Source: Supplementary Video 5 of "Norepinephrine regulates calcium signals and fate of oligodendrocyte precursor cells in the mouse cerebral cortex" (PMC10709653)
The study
The authors use two-photon microscopy in the somatosensory (S1) cortex of awake mice to record calcium signals in oligodendrocyte precursor cells, and ask which inputs drive them and how they relate to cell fate. The mouse is head-fixed but can move an air-floated cage (Mobile HomeCage) whose position and speed are tracked.

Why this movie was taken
It is a control recording of layer 2/3 neurons rather than precursor cells. A virus (AAV9-hSyn1-GCaMP6f) makes neurons express the calcium sensor GCaMP6f, brighter when calcium rises. Neurons were imaged before and after DSP-4, a toxin for noradrenergic fibres; the caption does not say which session this is. Top left: pseudocoloured GCaMP6f signal. Top right: grey average projection, with cells detected as active filled green and counted. Bottom: cage track (left), speed in mm/s (centre), number of active cells (right). Acquired at 15 frames/s, displayed at 200 frames/s; clock 00:00 to 10:11 min. Scale bar 25 µm.

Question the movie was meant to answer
How does calcium activity in these neurons vary over time, and does it bear any relation to the mouse's movement?

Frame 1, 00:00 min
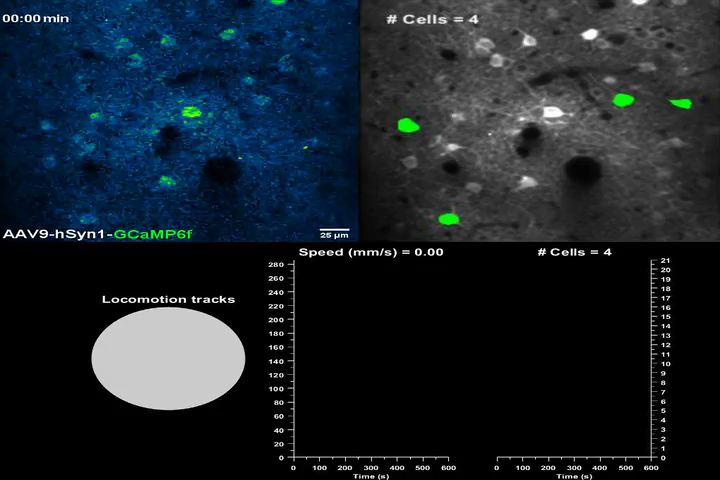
Layer 2/3 neurons of the somatosensory cortex lie here in a dense mesh of dendrites and axons, the neuropil, which glows faintly around them because it also carries GCaMP6f. Several somata appear as rings, since the sensor is largely kept out of the nucleus, and the round and elongated dark gaps are probably blood vessels, which lack it. When a neuron fires, voltage-gated channels admit calcium, which pumps and exchangers clear over the next fraction of a second to seconds. GCaMP6f thus reports spiking indirectly, smoothing bursts into transients.

In other work, layer 2/3 neurons fire sparsely at rest, and in barrel cortex running with whisking raises their activity (PMC6565743), through sensory feedback, motor input and arousal signals that include noradrenaline from the locus coeruleus. The recording asks whether these neurons follow movement; whether noradrenergic fibres are intact here is unknown.

The mouse starts at rest, with speed at 0.00 mm/s, yet four scattered neurons are already scored active, so the scoring does not require locomotion. None of the four outshines its surroundings, so any firing behind these scores is weak or already fading. The brightest soma, near the centre, is not among them: steady brightness can reflect strong sensor expression or high resting calcium, whereas activity is presumably scored as a rise above each cell's own baseline.

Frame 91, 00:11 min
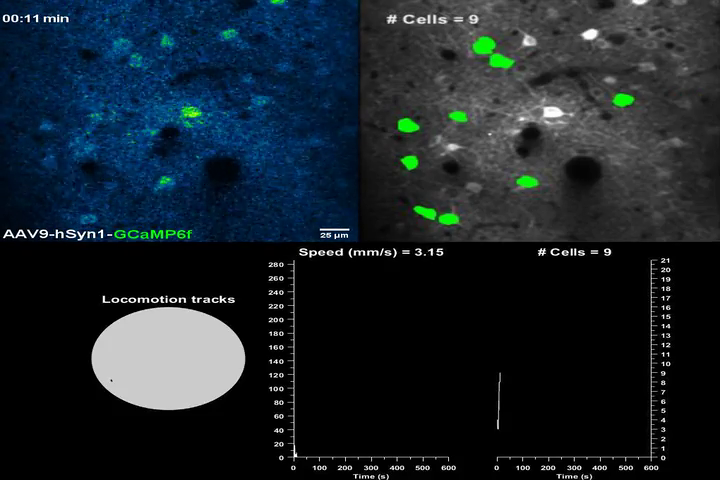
The layer 2/3 network moves into a more active state within seconds. The active count dips from four to three, holds until about 4 s, then climbs to six, eight and nine. The newcomers include an adjacent pair in the upper tissue, and one of the pair visibly brightens with its dendrites near 8-9 s, so this cell at least is firing. Three neurons stay marked throughout although their somata hardly rise above their surroundings, so a long mark need not mean repeated firing; the scoring may catch weak rises or use a broad window. One neuron at the tissue edge switches off, on and off again, so membership turns over.

The mouse makes a brief, weak movement, below about 20 mm/s, at the outset, then stays at 1-5 mm/s, which is close to its resting level. Whisking or arousal could recruit these cells, but one episode cannot separate them from spontaneous firing. A fine process running out from the brightest soma stands out at 9 s, probably from calcium entry.

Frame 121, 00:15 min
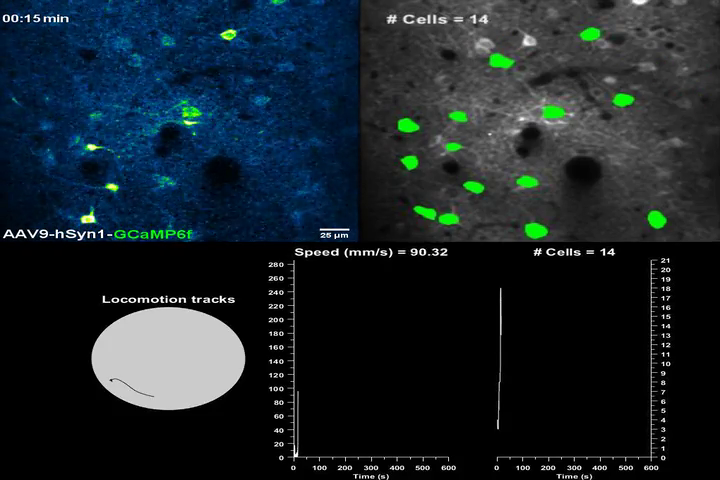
The layer 2/3 network fires in a brief, near-synchronous burst that starts before the mouse runs. Active neurons jump from 11 to 18 at about 13 s, while speed is only 1.19 mm/s; speed then reaches 14 and 90 mm/s as the count falls to 14. Feedback from running therefore cannot have started the burst. Motor preparation, whisking, straining against the fixation or rising arousal are likelier, and chance coincidence remains possible.

Calcium first floods long dendrites and neuropil as well as somata, probably through back-propagating spikes and synaptic input. Vessels and dim somata stay in place, so a focus shift is unlikely, which also favours calcium entry for the processes noted earlier. Dendrites fade by 15 s while three somata stay bright, consistent with faster clearance in thin processes, whose surface is large for their volume. One soma brightens only as running develops, so recruitment is staggered.

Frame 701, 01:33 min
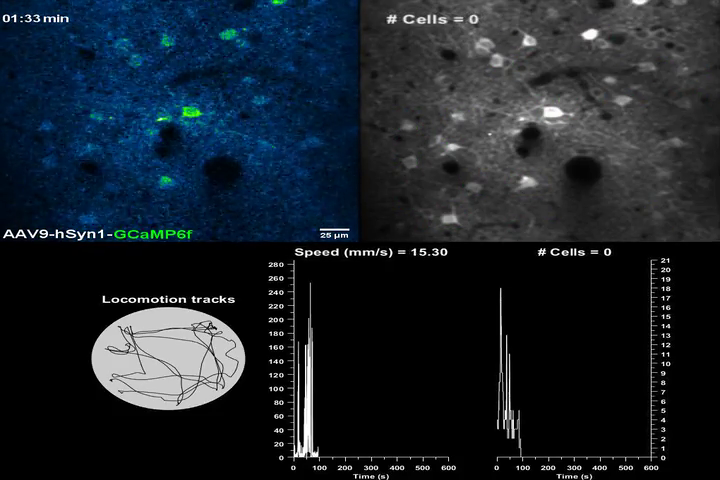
The layer 2/3 network falls back from its synchronous burst to sparse firing, then to no scored activity. Active neurons drop from 14 to three by 27 s, rise in two smaller bursts of 13 cells near 36 s and 11 near 48 s, stay at about five or fewer, and reach zero by 01:33.

The two small bursts differ in their relation to movement. The first comes with the mouse nearly still, several seconds before it runs, and about a second after long branches on both sides of the central vessels light up. The second comes during running, just after a peak near 118 mm/s, so movement, stopping or arousal could contribute there. Recruitment does not scale with speed, however: the fastest running, about 250 mm/s just after 60 s, engages only a few neurons, and none is scored at 15.30 mm/s. Adaptation or inhibition could damp later responses; declining spontaneous bursts would look similar. Bleaching is unlikely, since resting signal holds.

The central soma stays bright at zero count, supporting high resting signal. Two neurons remain marked almost throughout to 01:19. The lower one flares anew near 36, 54 and 70 s, so it does fire repeatedly; the other never rises clearly, so its score says little about spiking.

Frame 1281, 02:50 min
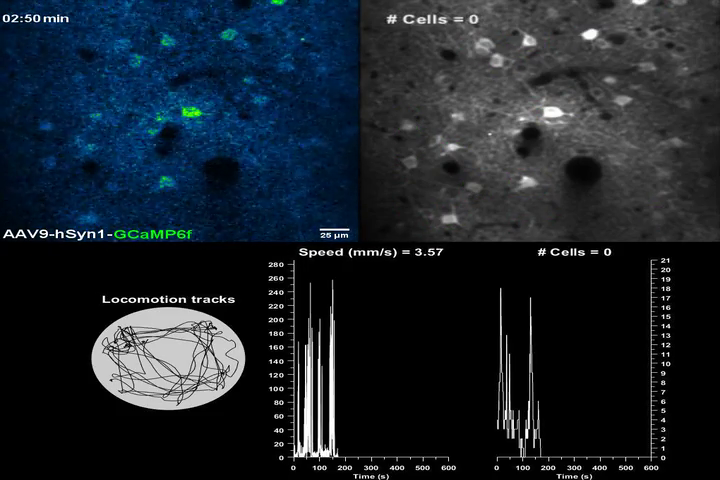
The layer 2/3 network recovers from silence into a second large burst, then quiets again. Active neurons rise from two at 01:59 through six at 02:04 and 11 near 02:07 to 17 near 130 s, and 14 remain at 02:12, when speed is only 5.31 mm/s. Recruitment therefore builds over several seconds, with a few somata flaring before the rest. Long dendrites and several somata then light up together, so calcium enters across whole cells, probably through back-propagating spikes with strong synaptic drive.

Fast running does not reproduce this: the bout near 100 s, about 200 mm/s, engages at most a few neurons. Bouts up to about 258 mm/s begin roughly 9 s after the burst, while the count is still falling from seven to between one and four. Speed is therefore a poor predictor; a shared arousal change, whisking or spontaneous synchrony could recruit the cells.

The nearly full-sized burst argues against lasting adaptation or steady decline, which I suggested earlier. The bright central soma is scored active in it and brightens by about 40%, far less than the several-fold flares of other somata, so it can rise only modestly above its high signal. A neuron near the tissue edge is marked before, during and after the burst, suggesting uneven excitability. By 02:50 none is scored.

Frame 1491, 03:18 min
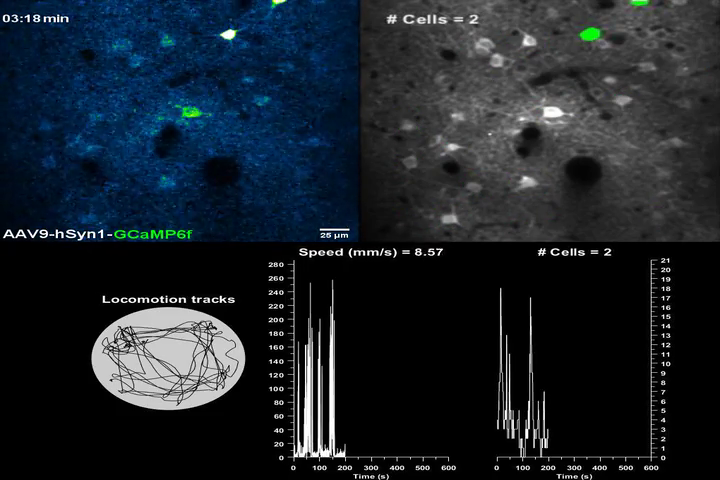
The layer 2/3 network leaves its silence through sparse, staggered firing by individual neurons, while the mouse barely moves. One to three neurons are scored at most moments, with a brief rise to seven near 183 s, and speed stays below about 20 mm/s. Running is therefore not needed for this firing, though unseen whisking or arousal could contribute.

One neuron lights up with its thin dendrites at 03:00, and another does so more strongly at 03:13, while the surrounding neuropil stays dim. Back-propagating spikes in single cells probably explain this, without the shared drive of the large bursts. The second soma is still intense at 03:18 after its dendrites fade, longer than one short GCaMP6f transient should last, so repeated firing is likely there.

At 02:54 a long process beside the bright central soma brightens although that soma is not scored; it could be a local dendritic event or a process from another neuron. Three neighbours scored at 03:04 look dim, again suggesting that scores can outlast visible transients or catch weak ones.

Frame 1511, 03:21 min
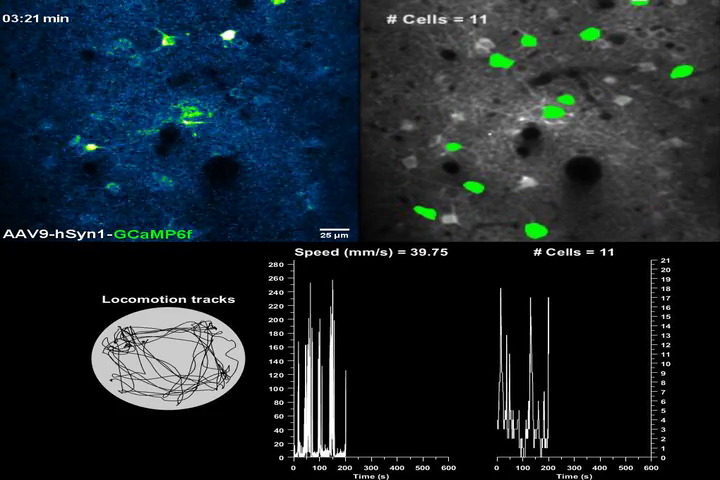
The layer 2/3 network erupts from sparse firing into a third large, near-synchronous burst that starts before the mouse speeds up. The active count leaps from 2 to 17 at 03:19, while speed is only 6.28 mm/s. Speed then reaches about 125 mm/s, and by 03:21 it is 39.75 mm/s with 11 neurons scored. As in the first burst, feedback from running cannot explain the start; arousal, motor preparation or whisking probably could.

Calcium first rises through the neuropil and a long dendrite near the central soma, as expected from shared synaptic input. At 03:20 other dendrites and an upper neuron light up, suggesting staggered recruitment, though a slight focus shift could contribute. By 03:21 the neuropil and most dendrites have dimmed, while several somata remain bright, again fitting faster clearance in thin processes.

The upper neuron was already scored at 03:19 while still dim, so scoring can lead as well as outlast visible transients. Sub-second timing should therefore rest on the calcium signal, not the count.

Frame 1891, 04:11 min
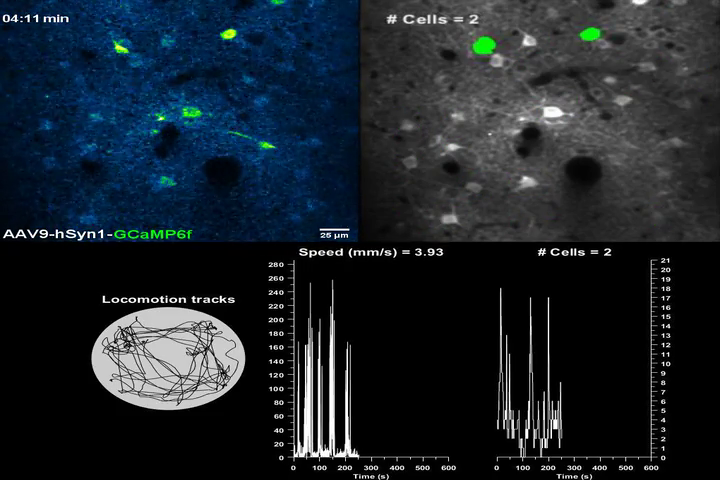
The layer 2/3 network drops out of its shared burst into sparse firing by a changing set of neurons. The active count falls from 11 to 3 by 03:29, and only four neurons are scored at 03:38 while the mouse runs at 163.10 mm/s. Strong running therefore again fails to sustain broad recruitment. Five are scored at 03:45 and 03:54, and a smaller rise to about eight near 246 s comes with almost no movement, as expected if spontaneous or arousal-linked input can drive these cells.

One upper neuron is scored at every sampled moment, and its calcium peaks again and again, roughly every 10-15 s, which suggests repeated firing rather than one long transient.

From 04:08 long branches on both sides of the central vessels light up, as they did at 00:35, and at 04:09 one of the upper pair flares with its dendrite. By 04:11 that soma and the branch leading away past the vessels are still bright while most neuropil stays dim, so calcium probably entered through back-propagating spikes or dendritic spikes in individual cells. The branch is not scored and has no clear soma in the plane, so the count misses some active neurons, and my earlier "silence" at zero count was too strong.

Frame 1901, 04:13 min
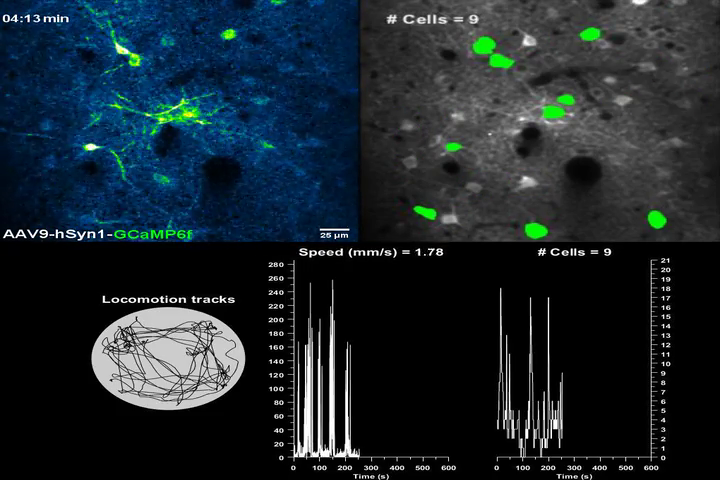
The layer 2/3 network recruits a clustered group of neurons within about a second while the mouse stays nearly still. The active count goes from 2 to 3, then to 9 at 04:13, with speed between 1.78 and 7.26 mm/s. Running is not needed for this rise; spontaneous shared input, whisking or arousal could drive it, and whether movement follows is not yet visible.

The bright central neuron is now scored, and a spray of dendrites lights up around it. Two adjacent upper neurons and a small soma to the left also brighten, the upper pair with a long process. Distant neuropil brightens little, so calcium probably enters through back-propagating spikes in these cells, with synaptic input favouring some branches. Vessels keep their outlines, arguing against a focus shift.

The unscored branch past the vessels fades as these cells rise, so calcium passes from one set of processes to another within a few seconds; the small burst at 00:36 also followed a flash in this branch. Only about four of the nine scored somata, among them the upper pair and the small left soma, rise clearly above their surroundings, and three scored at the lower edge stay dim, so nine overstates strong firing.

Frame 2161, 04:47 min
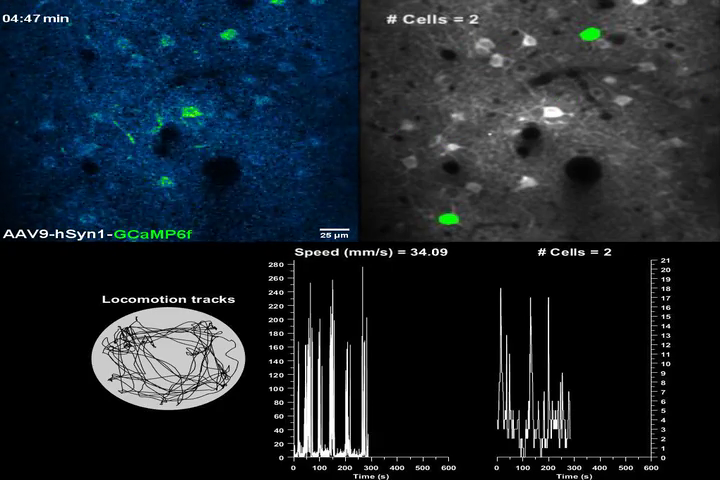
The layer 2/3 network falls back to sparse firing after its clustered burst, and the fastest running so far does not bring it back. The active count drops from nine to four by 04:18, and dendrites around the central soma go dark while the mouse is still nearly still. Running is evident only by 04:24, about 10 s after the burst, so immediate motor preparation is an unlikely cause of that burst. Speed peaks near 275 mm/s around 267 s, yet only two to four neurons are scored at the sampled moments, with a brief rise to about seven near 280 s.

One upper neuron stays scored throughout, brightest at 04:18 and 04:35 when speed is low. It probably fires repeatedly, perhaps with less drive or more inhibition during running, though these samples are few.

At 04:47 short process segments brighten near the central vessels without a matching soma flare. They could be local dendritic calcium events, or branches of neurons outside the plane; the tissue does not shift sideways, but movement in depth cannot be excluded.

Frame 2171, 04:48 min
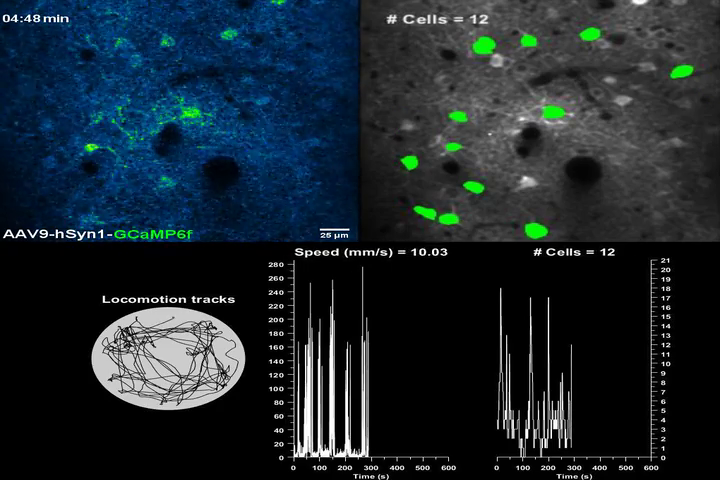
The layer 2/3 network recruits a broad group of neurons within about a second, this time during or just after running. The active count jumps from 2 to 12 while the speed trace shows a spike near 180 mm/s, already down to 10.03 mm/s. Unlike the first and third bursts, running feedback could contribute here, as could stopping, whisking or arousal; their order within this second is unresolved.

Calcium rises in a web of dendrites between the bright central soma and a small soma to its left, which flares with its process. Both also brightened at 04:13, suggesting shared input or connections. The process segments seen at 04:47 may have been the start of this recruitment rather than isolated local events. Vessels and dim somata hold their place, so sideways tissue movement does not explain the new branches.

The lower-edge neurons are scored again but look dim, so strong firing is probably narrower than twelve cells.

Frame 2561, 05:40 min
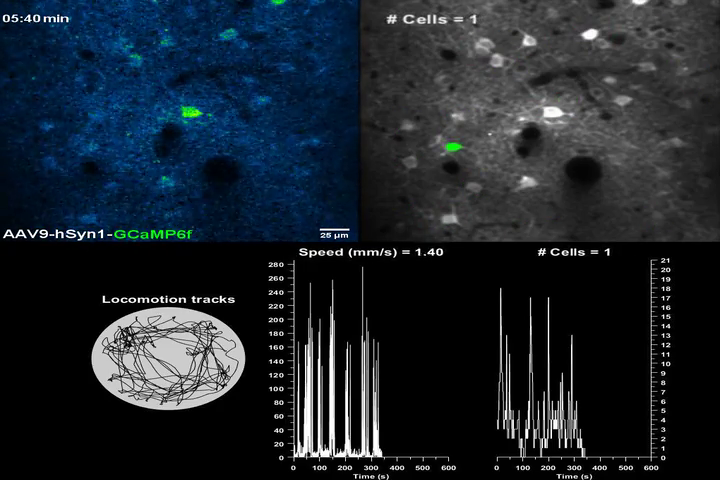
The layer 2/3 network falls from its broad burst, which peaks near 13 cells, back through sparse firing to almost no scored activity. The count is 3 by 04:57, 0 at 05:32 and 1 at 05:40. Running bouts near 310-330 s reach about 170 mm/s; the count touches six as the first begins, then falls to about three or fewer while running continues. Movement again fails to sustain recruitment; waning shared drive or stronger inhibition could explain the decline.

Individual neurons still fire strongly without running. At 05:06, with speed at 0.47 mm/s, one upper neuron flares intensely and another brightens to its left, probably through spike bursts. The first is still bright and scored at 05:15, fading over some 20 s, far slower than one GCaMP6f transient, so it probably keeps firing at a falling rate.

At 05:06 a bright spot and short process also light up between the central soma and the vessels, while that soma is unscored. This is not the process seen at 02:54, which ran from the far side of the soma, so at least two sets of branches near this soma can fill with calcium without it. The only neuron scored at 05:40 looks dim, so even this count may mark a weak transient.

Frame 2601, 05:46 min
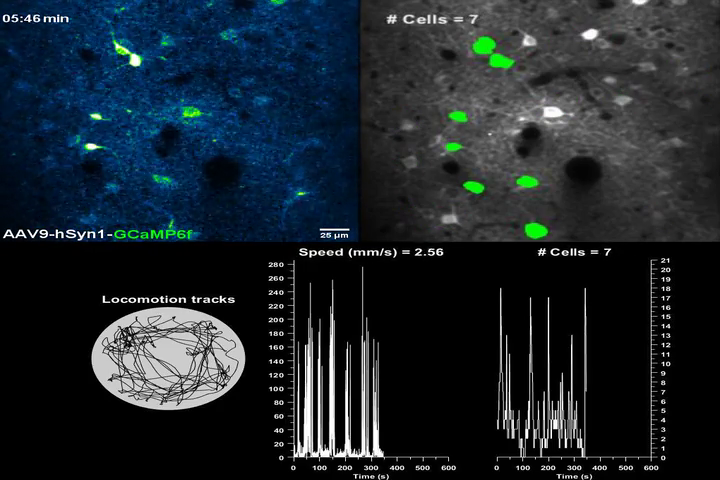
The layer 2/3 network erupts from near silence into a burst as large as any so far, while the mouse stays almost still. The active count leaps from 1 to 18 by 05:42, then falls to 7, with sampled speeds below 5 mm/s. No running bout accompanies the burst and the last ended roughly 10 s earlier, so neither running feedback nor imminent running is required; shared spontaneous input, arousal or unseen whisking remain possible.

Recruitment spreads over about three seconds. The process beside the central soma and a small soma to its left light up first, then a wider dendritic web and one upper neuron. By 05:45 its neighbour flares with a thick dendrite, as does a second small soma. Dendrites fade by 05:46 while these somata stay bright, probably through continued firing plus slower clearance.

The neuron scored at 05:40 is that first small soma, so its score probably led a strong transient rather than marking a weak one. A bright neuron toward the lower right goes unscored.

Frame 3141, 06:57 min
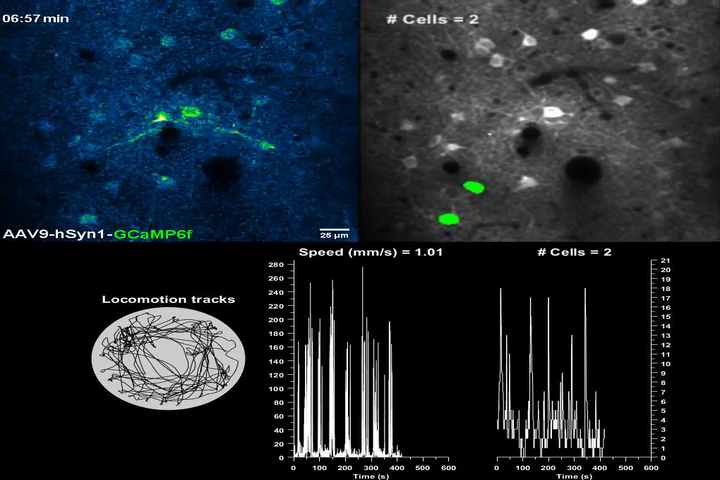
The layer 2/3 network falls from its burst back to sparse firing by a changing set of neurons. The count falls to one by 05:58. A run near 375 s that approaches 200 mm/s engages almost no cells: two are scored at 06:10 at 115.39 mm/s, and none a few seconds later at 184 mm/s. A small rise to seven near 384 s comes only after this bout, too weak a link to tie it to running.

Individual cells still fire strongly. At about 06:50 a lower left soma flares on its own with a thin process, probably through a spike burst, and it stays scored to the end of this interval although it soon dims.

At 06:57, with the mouse nearly still, calcium fills a bright spot beside the central soma and long branches that arch about 145 µm across the vessel region, yet that soma neither brightens nor is scored. The same branches lit up at 00:35 and 04:08, each time shortly before a burst, and the spot is where calcium rose at 05:06. They probably belong to a neuron, or to two, whose soma lies outside the plane, invaded by back-propagating spikes or a dendritic calcium spike.

A thin process also lights up unscored at 06:45, so a soma-based count misses part of the activity.

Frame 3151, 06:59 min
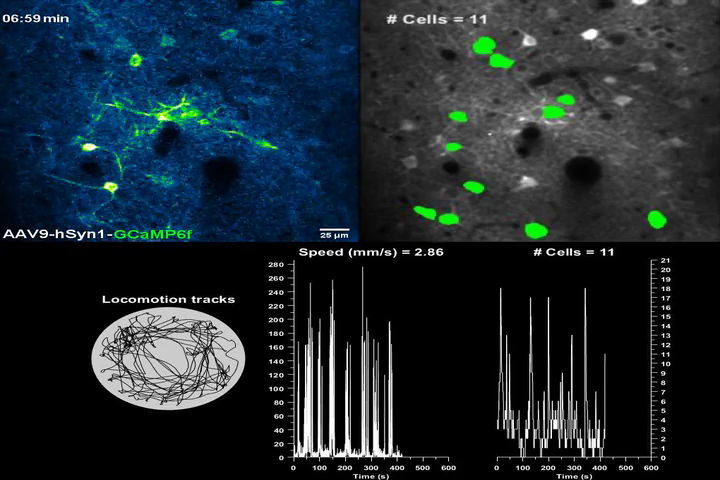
The layer 2/3 network recruits another shared burst within about two seconds while the mouse stays almost still. The active count holds at 2 and then jumps to 11 at 06:59, with sampled speeds below 3 mm/s. The last strong running bout ended roughly 40 s earlier, the clearest separation yet, so shared spontaneous input, arousal or unseen whisking is likelier than running feedback.

Calcium builds first in the long branches by the central vessels. It then spreads through dendrites around the central soma, which is now scored, as two small somata to its left flare with their processes and one upper neuron brightens. This order resembles the bursts at 00:36 and 04:13, which also followed a flash in these branches, so the 06:57 event may have been early recruitment rather than an isolated event; whether it drives the others is unknown. The burst at 05:42 began elsewhere, with the process leading left from the central soma.

The lower of the two left somata was already scored from its flare at 06:50, so its mark outlasted one transient and ran into the next. Only about four of the eleven scored somata rise clearly above their surroundings, and several at the lower edge remain dim, so eleven overstates strong firing.

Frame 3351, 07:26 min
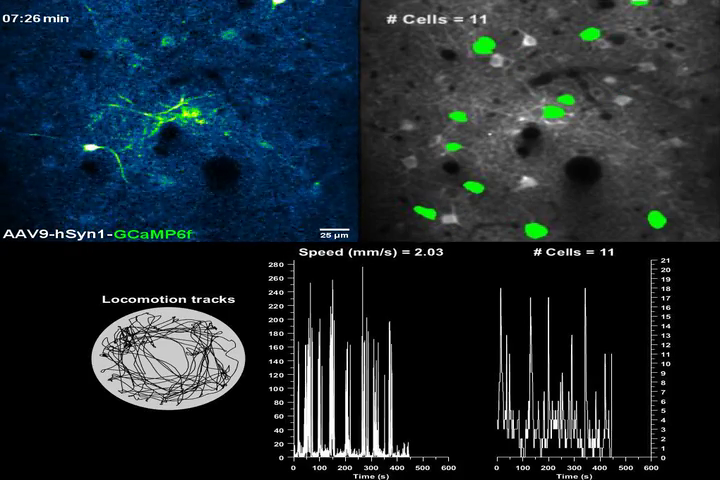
The layer 2/3 network drains to zero scored cells over about 20 s, then bursts again with an overlapping set of neurons. The count falls through 4, 3, 2 and 1 to 0 at 07:22, then reaches 6 at 07:25 and 11 by 07:26. The mouse moves only weakly, at about 20 mm/s or less, and sampled speeds stay under 4 mm/s, so running is again unnecessary.

The zero count is not full silence: at 07:23-07:25 the long branches arching past the vessels fill with calcium again, one to three seconds before the burst, as at 06:57. They are mostly dark by 07:26. This repeat strengthens the idea that their activity often comes early in recruitment, without showing that it is the cause.

Nine of the 11 cells scored now were also scored at 06:59, including the central pair and three left somata. A recurring ensemble, bound by common input or mutual connections, could explain this, but only the small left soma and one at the tissue edge rise clearly above their surroundings, so shared neuropil signal probably adds to many of the scores. The small left soma flares with its process and dendrites light up around the central soma, but the lower left soma, bright last time, stays dim though scored. The upper neuron that stayed scored longest during the decline is absent, perhaps through reduced excitability or different input.

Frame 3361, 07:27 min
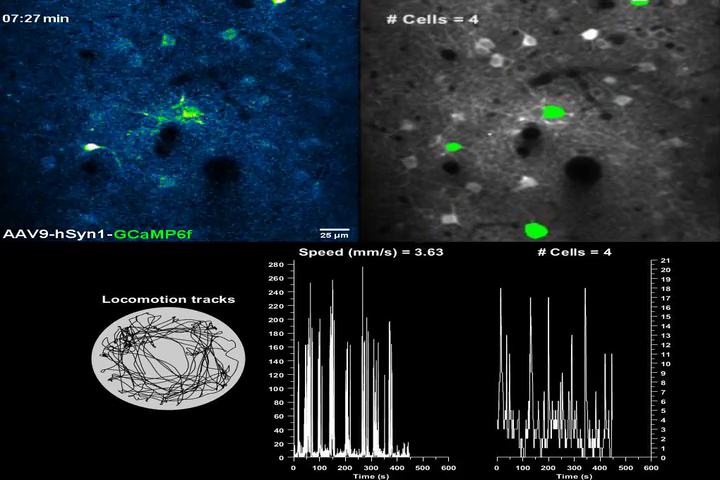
The layer 2/3 ensemble breaks up within about a second, leaving a few neurons with high calcium. The active count falls from 11 to 4 while the mouse barely moves (2.03 to 3.63 mm/s), so stopping a run cannot explain the collapse. Shared excitation probably ends, perhaps helped by inhibition.

Calcium leaves the thin processes first. The small left soma stays intense while its long descending process fades to a stub, and the dendrites left of the central soma shrink back toward it. This repeats the earlier bursts, fitting faster clearance in dendrites and perhaps continued somatic firing.

Seven cells lose their scores together as this dendritic signal fades, most of them never visibly bright. That is compatible with weak, brief transients, and with neuropil contributing to some scores, so the recurring ensemble may be smaller than nine. Scores also need not long outlast a burst, although one lower-edge neuron stays scored while dim.

